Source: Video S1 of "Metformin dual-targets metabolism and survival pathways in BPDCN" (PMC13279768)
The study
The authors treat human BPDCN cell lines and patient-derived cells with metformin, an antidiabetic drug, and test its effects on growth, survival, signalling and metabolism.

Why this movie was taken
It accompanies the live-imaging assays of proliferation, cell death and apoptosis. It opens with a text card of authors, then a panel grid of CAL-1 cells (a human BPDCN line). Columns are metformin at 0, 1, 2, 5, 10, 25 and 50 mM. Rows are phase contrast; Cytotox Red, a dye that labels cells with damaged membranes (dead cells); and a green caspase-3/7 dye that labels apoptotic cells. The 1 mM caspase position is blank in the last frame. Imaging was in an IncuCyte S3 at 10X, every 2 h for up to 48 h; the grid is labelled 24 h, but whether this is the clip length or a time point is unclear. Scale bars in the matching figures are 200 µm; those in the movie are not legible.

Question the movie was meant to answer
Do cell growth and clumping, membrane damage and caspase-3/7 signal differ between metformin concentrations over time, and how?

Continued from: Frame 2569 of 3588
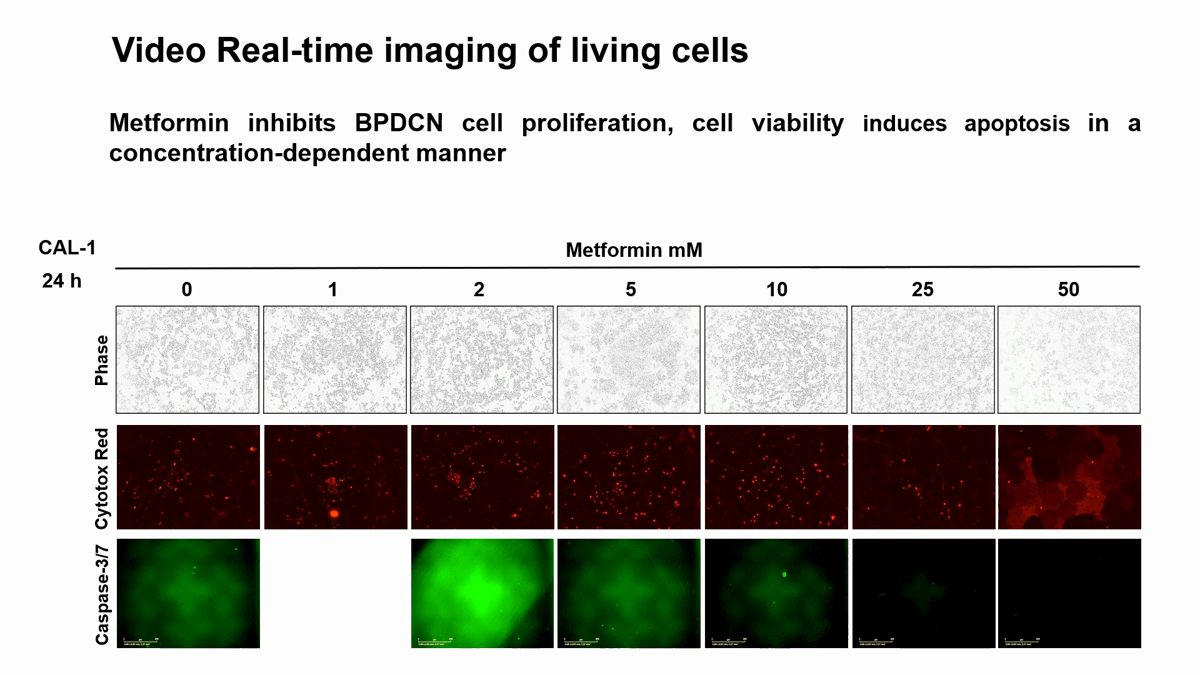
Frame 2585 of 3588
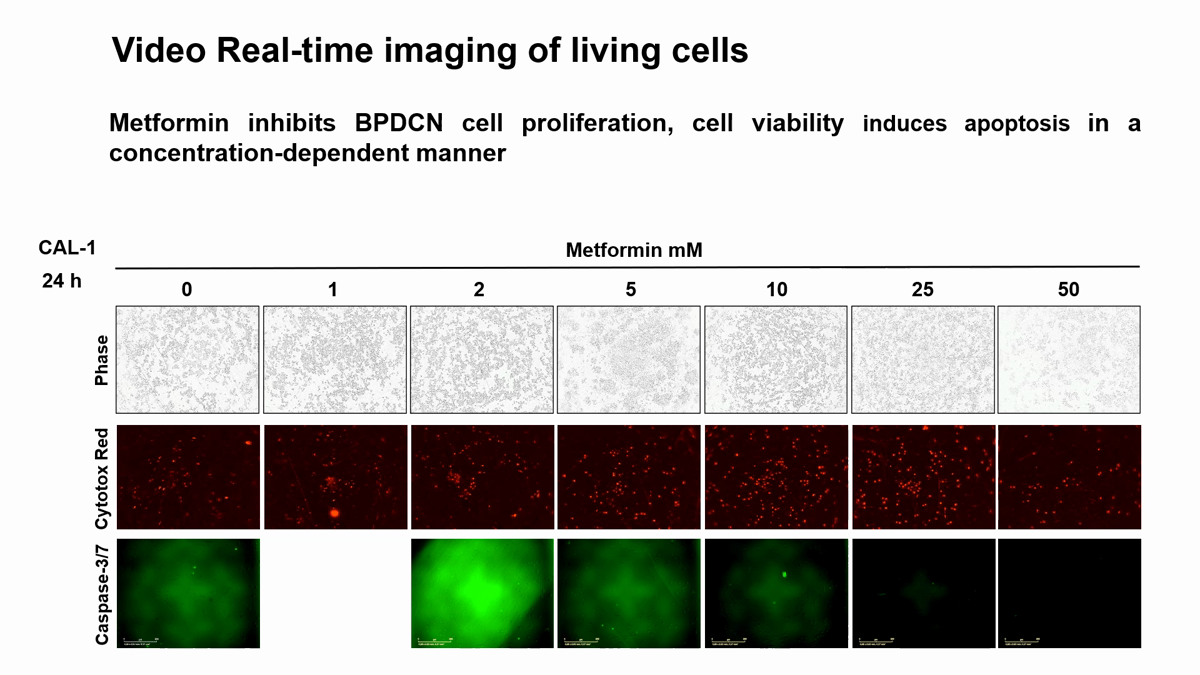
Many CAL-1 cells at 25 mM metformin lose membrane integrity in a single step: about thirty Cytotox Red-positive cells become roughly 125. At the same place in their clips, 10 mM cells had about eighty-five and 0–5 mM cells fifty to sixty, so membrane failure now tracks dose and comes earlier as dose rises. At 10 mM positives also rise again, to about 150. The 25 mM background had already cleared, so this is probably real new dye entry, consistent with energy failure overwhelming the cells. The 0–2 mM wells change little.

At 50 mM, the haze vanishes and exposes nearly sixty positive cells. Some were probably masked before, so they cannot all be called new deaths, but every other well showed only about twenty-five to thirty at this point, and this population is sparser. More death is therefore already present at the highest dose.

Phase contrast cannot show whether dye entry precedes visible breakup: the 25 and 50 mM panels have finished and hold their last images, and the 10 mM panel is back at its first. The caspase-3/7 panels remain unchanged, so the death route is unresolved.

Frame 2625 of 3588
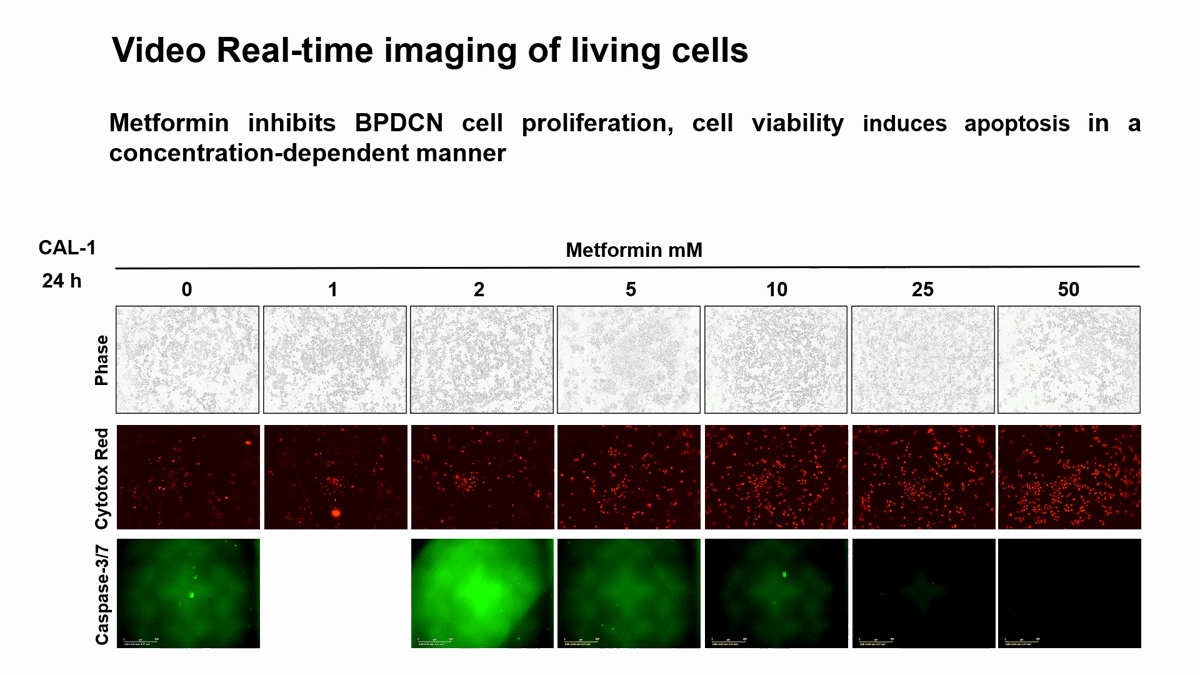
CAL-1 cells at 50 mM metformin lose membrane integrity en masse: Cytotox Red-positive cells jump from nearly sixty to about 240 in one step, then hold until the next image. At the same place in their clips, 25 mM cells had about 125 and 10 mM cells eighty-five. Counts rise together to about 185 at 25 and 10 mM, the 10 mM cells needing one more step to get there, while 0–2 mM wells stay near their background. Membrane failure thus comes earlier and faster with dose, which fits ATP supply falling below what ion pumps and membrane repair need, although nonspecific stress at 50 mM is also possible.

The 50 mM cells become sharp again in phase contrast only because that panel returns to its opening image. Their gradual paling during the series is therefore not cancelled, and may reflect ruptured cells losing contrast, cell loss or focus.

A few untreated cells near the centre acquire discrete caspase-3/7 signal, probably spontaneous apoptosis, as that clip starts. The drug-treated caspase panels remain essentially unchanged, so metformin-induced apoptosis is still undemonstrated.

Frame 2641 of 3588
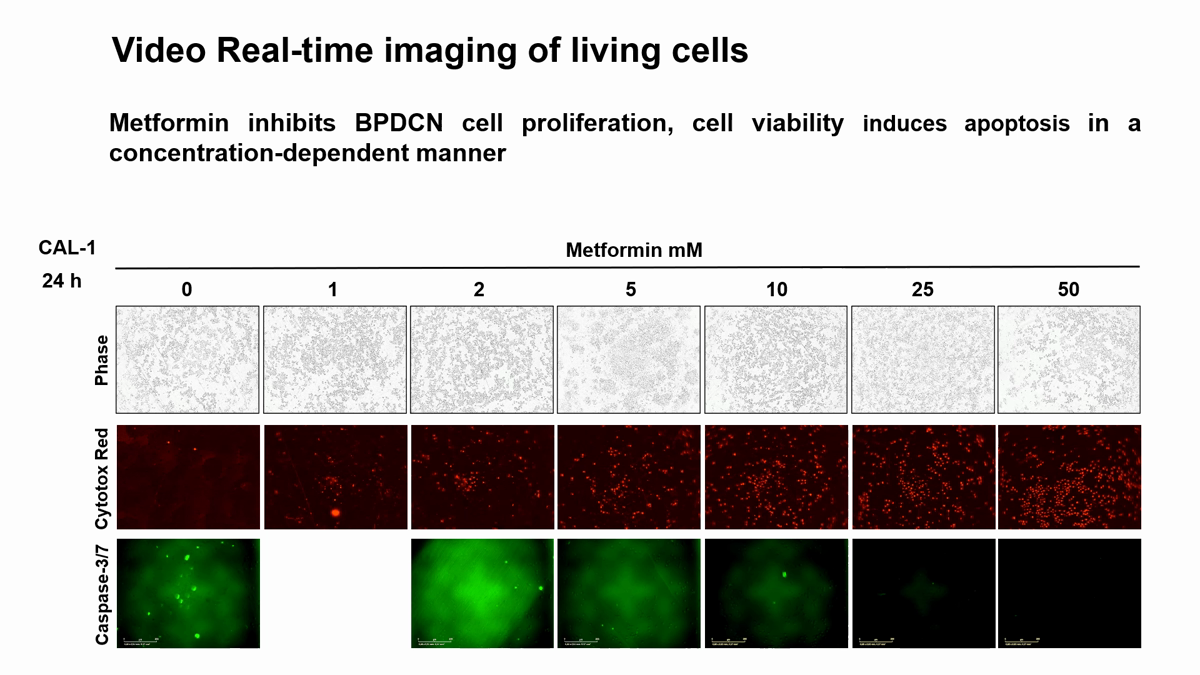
Untreated CAL-1 cells continue to enter the execution phase of apoptosis: discrete caspase-3/7-positive cells rise from a few to roughly ten, mostly near the centre of the well. With no metformin present, this is spontaneous death, probably from normal culture turnover or local crowding, and it sets the background any drug effect must exceed.

At 2 mM, about three discrete positive cells appear as that clip starts and the broad haze dims, which supports reading the haze as background rather than caspase activity. The remaining haze could hide weaker cells. The caspase panels from 5 to 50 mM are essentially unchanged.

At 25 and 50 mM more cells take up Cytotox Red, to about 215 and 285, in smaller steps than before, as if the cells most sensitive to the drug have already ruptured.

Nearly all Cytotox Red-positive cells vanish at once from the untreated well. Ruptured cells do not reseal and shed DNA-bound dye together, so the panel is back at its opening image, not recovering. Its completed series remains a control: untreated positives had levelled at about sixty since early in the clip.

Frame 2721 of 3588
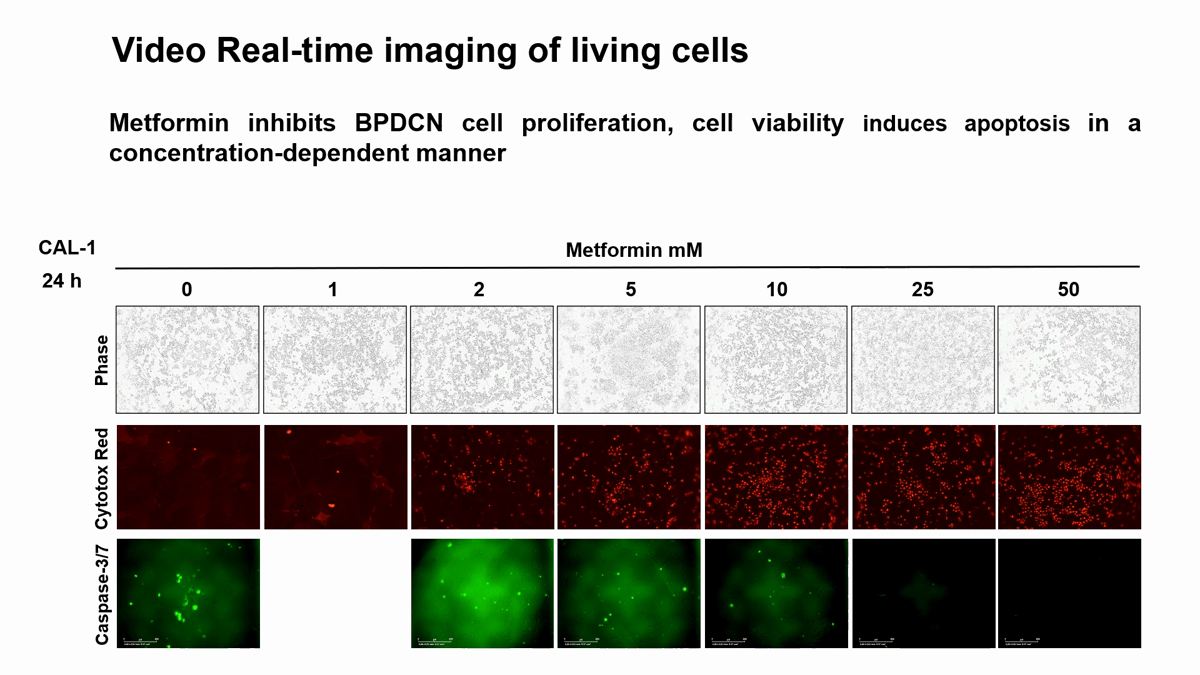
CAL-1 cells on metformin now enter the execution phase of apoptosis: discrete caspase-3/7-positive cells become visible across the 2 mM well, then at 5 mM and lastly at 10 mM, reaching roughly ten or more in each. This is real caspase activity, because the signal sits in individual cells rather than in the haze. It is not yet a drug effect, since untreated cells had similar numbers at the same place in their clip and now reach about twenty, partly clustered near the centre. The left-to-right order reflects staggered clip starts rather than sensitivity to metformin. The 25 and 50 mM caspase panels stay dark, at or before the start of their clips.

Cytotox Red-positive cells keep increasing at 5 mM, to about 160, and at 10 mM, to about 275, but level off near 215 at 25 mM and 280 at 50 mM. The highest doses have probably ruptured most cells able to respond, while 10 mM cells fail more slowly and end as numerous. Positives far outnumber caspase-positive cells, but the two readouts are not at the same stage. At 1 mM, nearly all Cytotox Red-positive cells vanish at once as the opening image returns, not recovery.

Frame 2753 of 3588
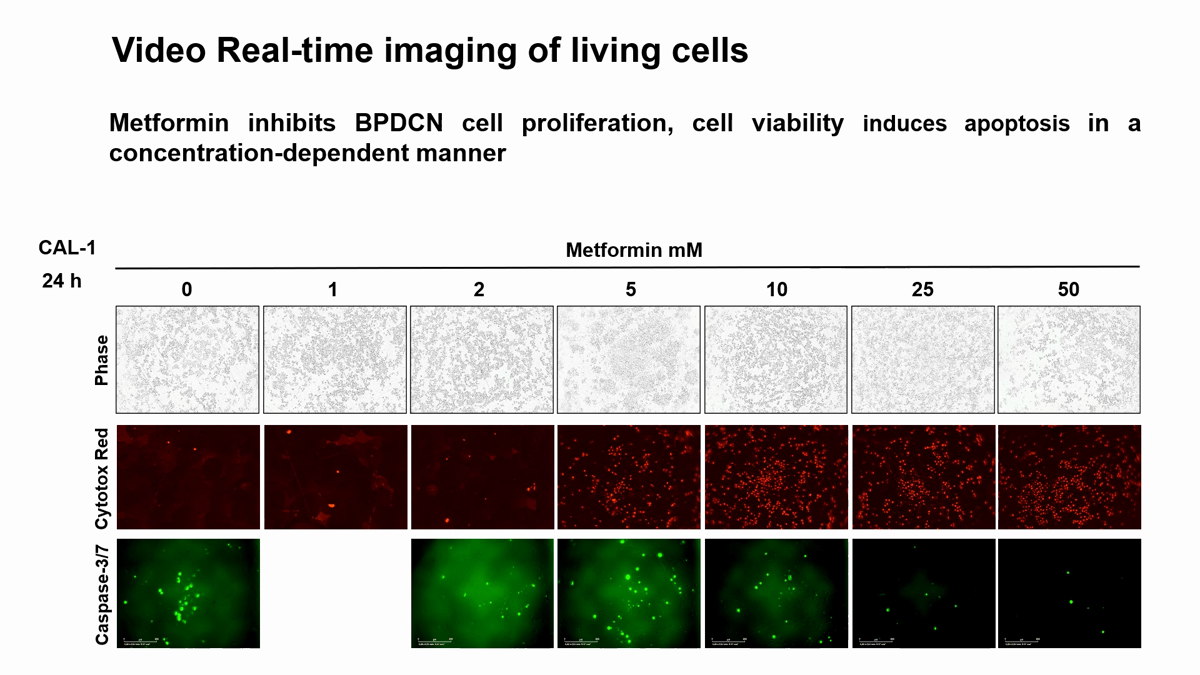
CAL-1 cells at 5 mM metformin enter the execution phase of apoptosis in growing numbers: caspase-3/7-positive cells rise from about fifteen to roughly thirty, many near the centre. Untreated cells had about twenty at the same place in their clip and now stand near twenty-five, in a central cluster, so a drug effect is plausible at 5 mM but still small. At 10 mM positives reach about seventeen and at 2 mM about twenty, no more than untreated cells did, while the 2 mM haze dims.

The first clear caspase-positive cells appear at 25 and 50 mM, about five and three, so executioner caspases can still be activated there and the earlier darkness reflected clips that had barely begun. These few contrast with more than two hundred Cytotox Red-positive cells at each dose. Severe ATP loss may divert death away from caspases, but the Cytotox Red series is near its end and the caspase series near its beginning, so the gap is not evidence for that.

At 2 mM, most Cytotox Red-positive cells vanish at once as the opening image returns, not recovery. Before that they had climbed to about 105, above the untreated sixty.

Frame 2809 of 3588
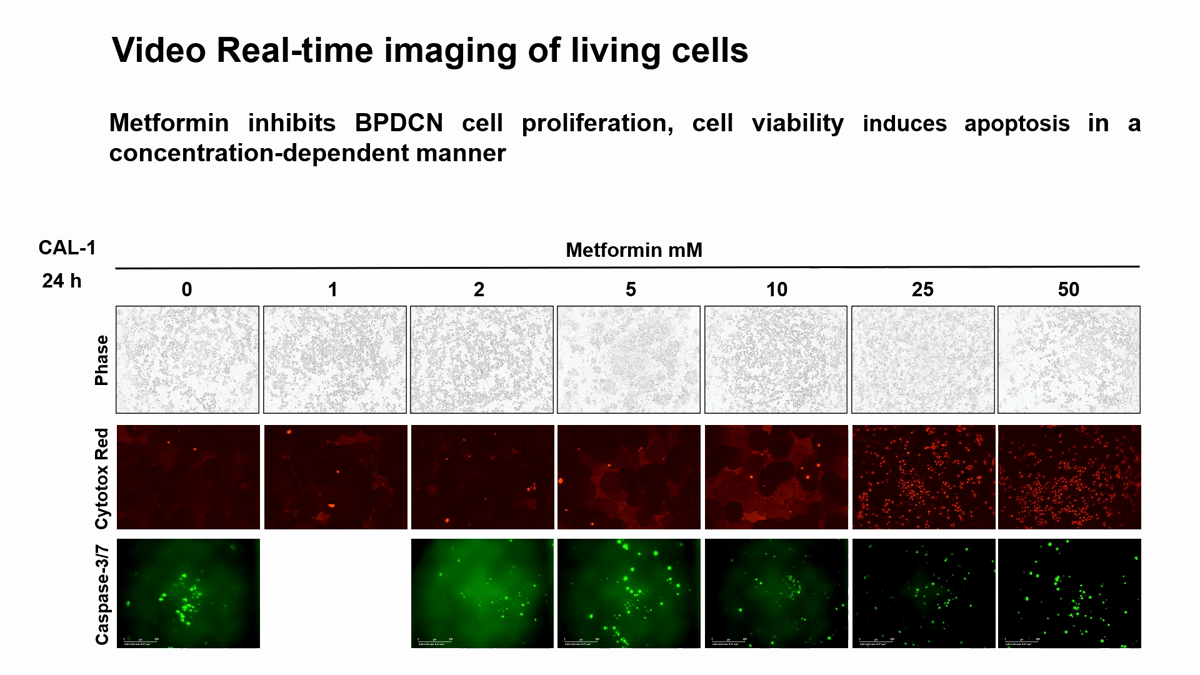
CAL-1 cells at 50 mM metformin now activate executioner caspases in large numbers: caspase-3/7-positive cells rise from a few to roughly twenty, then to about fifty in successive images. At 25 mM they climb from about five to nearly fifty. Even cells under what is presumably the heaviest energy stress can therefore complete the apoptotic cascade, which weakens the idea that ATP loss largely blocks caspases there.

The 50 mM population is sparse, yet at the same place in their clip untreated cells had only about twenty positives, and their central cluster changes little now. A drug effect is therefore increasingly likely. At 25 mM the excess appears one image later. Cytotox Red-positive cells still outnumber caspase-positive ones, but that series is ending while the caspase series has just begun, so the two totals cannot yet be compared.

At 10 mM, a cluster of small positive spots gathers near the centre; these could be shrunken cells or nuclear fragments, making counts uncertain.

Cytotox Red-positive cells vanish at 5 mM, then 10 mM, as the opening haze returns, which is the opening image again rather than recovery.

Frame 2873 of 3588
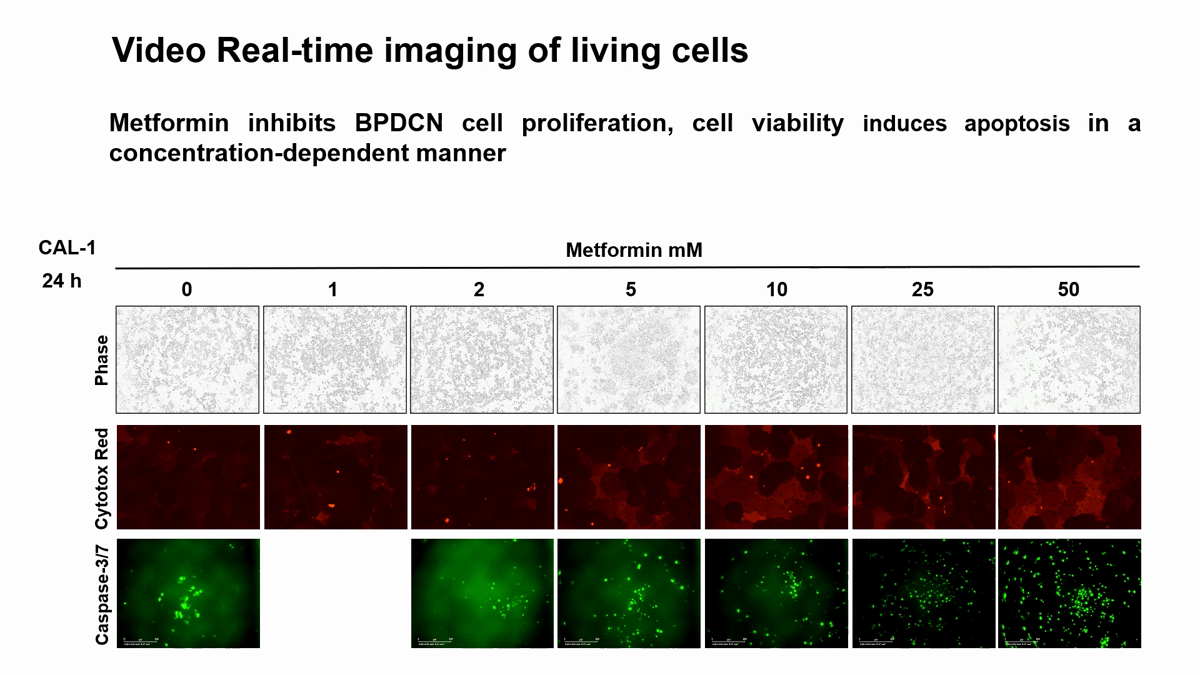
CAL-1 cells at 25 and 50 mM metformin activate executioner caspases on a much larger scale. Caspase-3/7-positive cells at 50 mM climb in steps from about fifty to about 155, and those at 25 mM from nearly fifty to about 120. Smaller rises occur at 5 and 10 mM, to about fifty each, while 0 and 2 mM barely change. At the same place in their clips, untreated cells had only about twenty-five positives, so the difference is not produced by the staggered starts. Caspase activation broadly tracks dose, most strikingly in the sparse 50 mM population, and metformin-induced apoptosis is well supported.

The gap with Cytotox Red narrows, weakening the earlier suggestion of a largely non-apoptotic route. Many cells probably activate caspases and then rupture, but the panels cannot show that order in single cells. Positives gather centrally even without drug, so settling or crowding probably contributes to their position. Untreated positives also lie close together and may merge, so their count could be somewhat low. The smaller spots at 25 mM could include nuclear fragments.

Cytotox Red-positive cells vanish at 25 and then 50 mM as the opening haze returns: opening images again, not recovery.

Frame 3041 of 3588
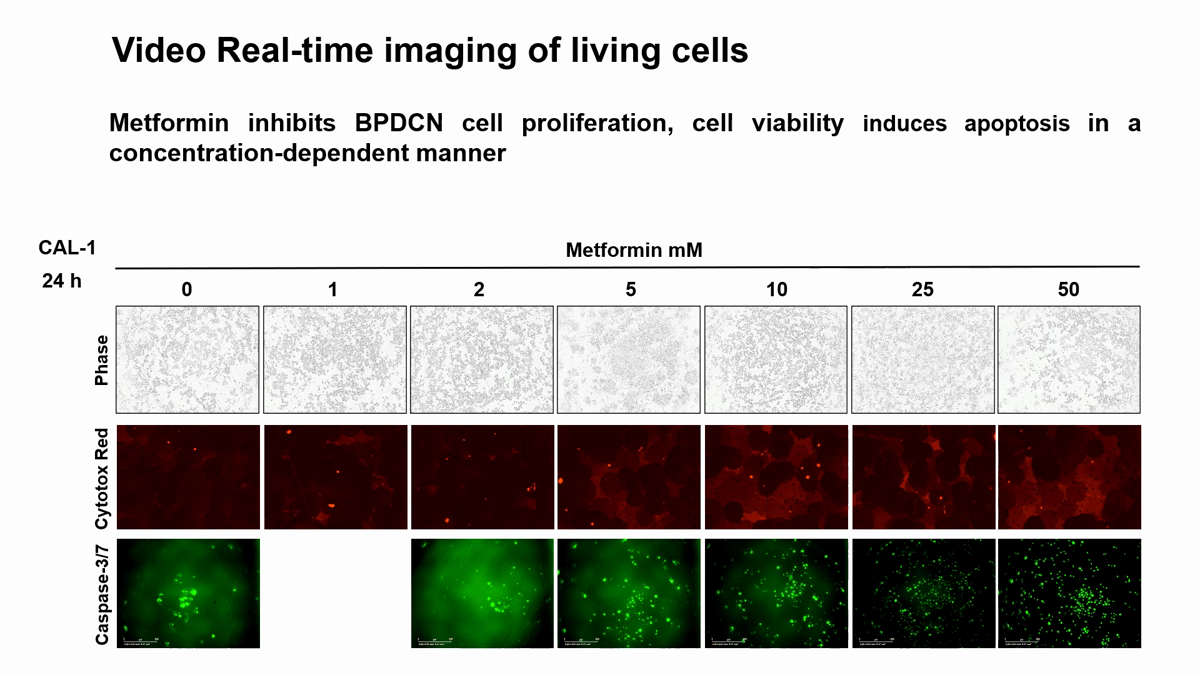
CAL-1 cells at 5 and 10 mM metformin keep entering the execution phase of apoptosis. Caspase-3/7-positive cells rise gradually from about fifty to seventy at 5 mM and from about fifty-five to a hundred at 10 mM, spreading outward from the central cluster, while the untreated and 2 mM wells stay near twenty-five to thirty-five. At this middle stage of their clips the doses are clearly separated, which strengthens the case for a drug effect at intermediate doses. A gradual rise suggests that individual cells cross the apoptotic threshold at different times, perhaps as their ATP reserves or survival signalling fail unevenly.

At 25 and 50 mM, the increase levels off at about 150 and 185, and many labelled spots become smaller and dimmer. Apoptotic nuclei are probably condensing, breaking up or losing dye, so this need not mean cells have recovered; most cells able to activate caspases may already have done so, and focus could contribute.

Phase contrast and Cytotox Red stay fixed, Cytotox Red on its opening images, so they cannot show whether these caspase-positive cells later rupture.

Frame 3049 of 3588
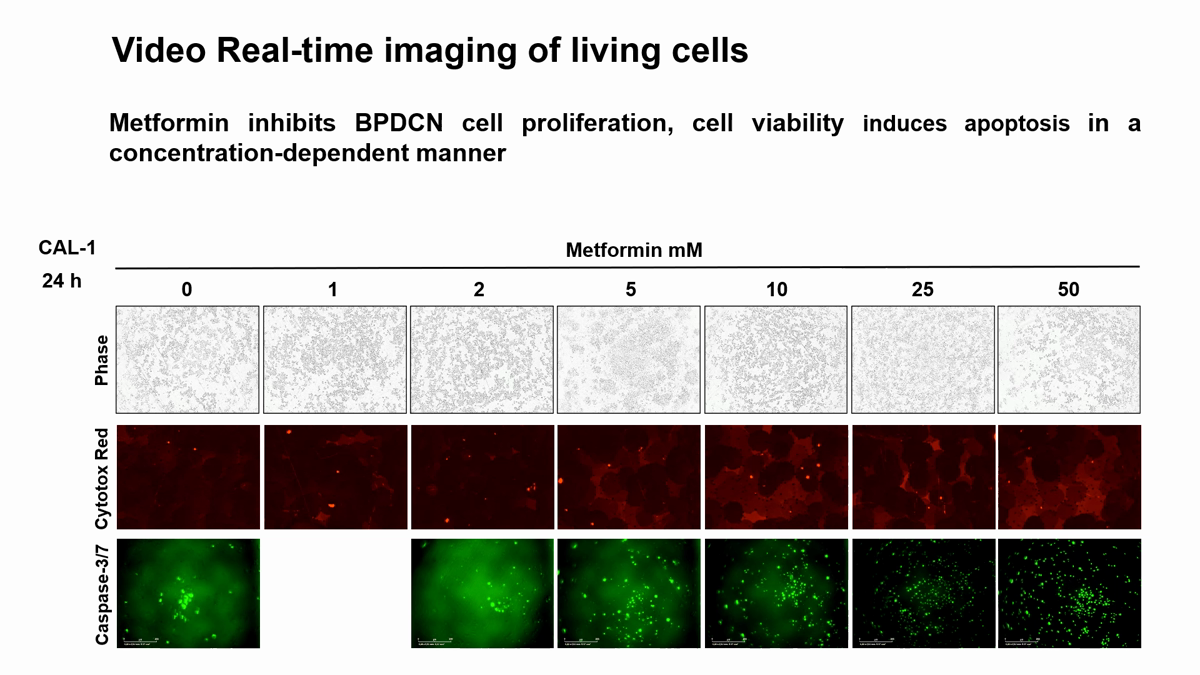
Untreated CAL-1 cells show little new apoptosis. Their caspase-3/7-positive cells stay at roughly twenty-five, but those near the centre draw into a tighter cluster, while an isolated positive cell to one side dims. The labelled cells are probably being carried together as a clump compacts or drifts, since suspension cells are only loosely held and dying cells can stay attached to living neighbours. Phase contrast is on its opening image here, so the clump cannot be followed at the same moment, but earlier in the movie the untreated cells did fuse into one field-filling aggregate. The dimming could be nuclear breakup, dye loss or a shift out of focus.

This supports the earlier idea that settling or crowding, rather than metformin, helps set where positive cells gather. A central cluster is therefore not a sign of drug action; the number of positive cells is the better comparison, with the caution that crowded cells may be counted together. The treated caspase panels do not clearly change over this short interval, so the dose-related difference stands.

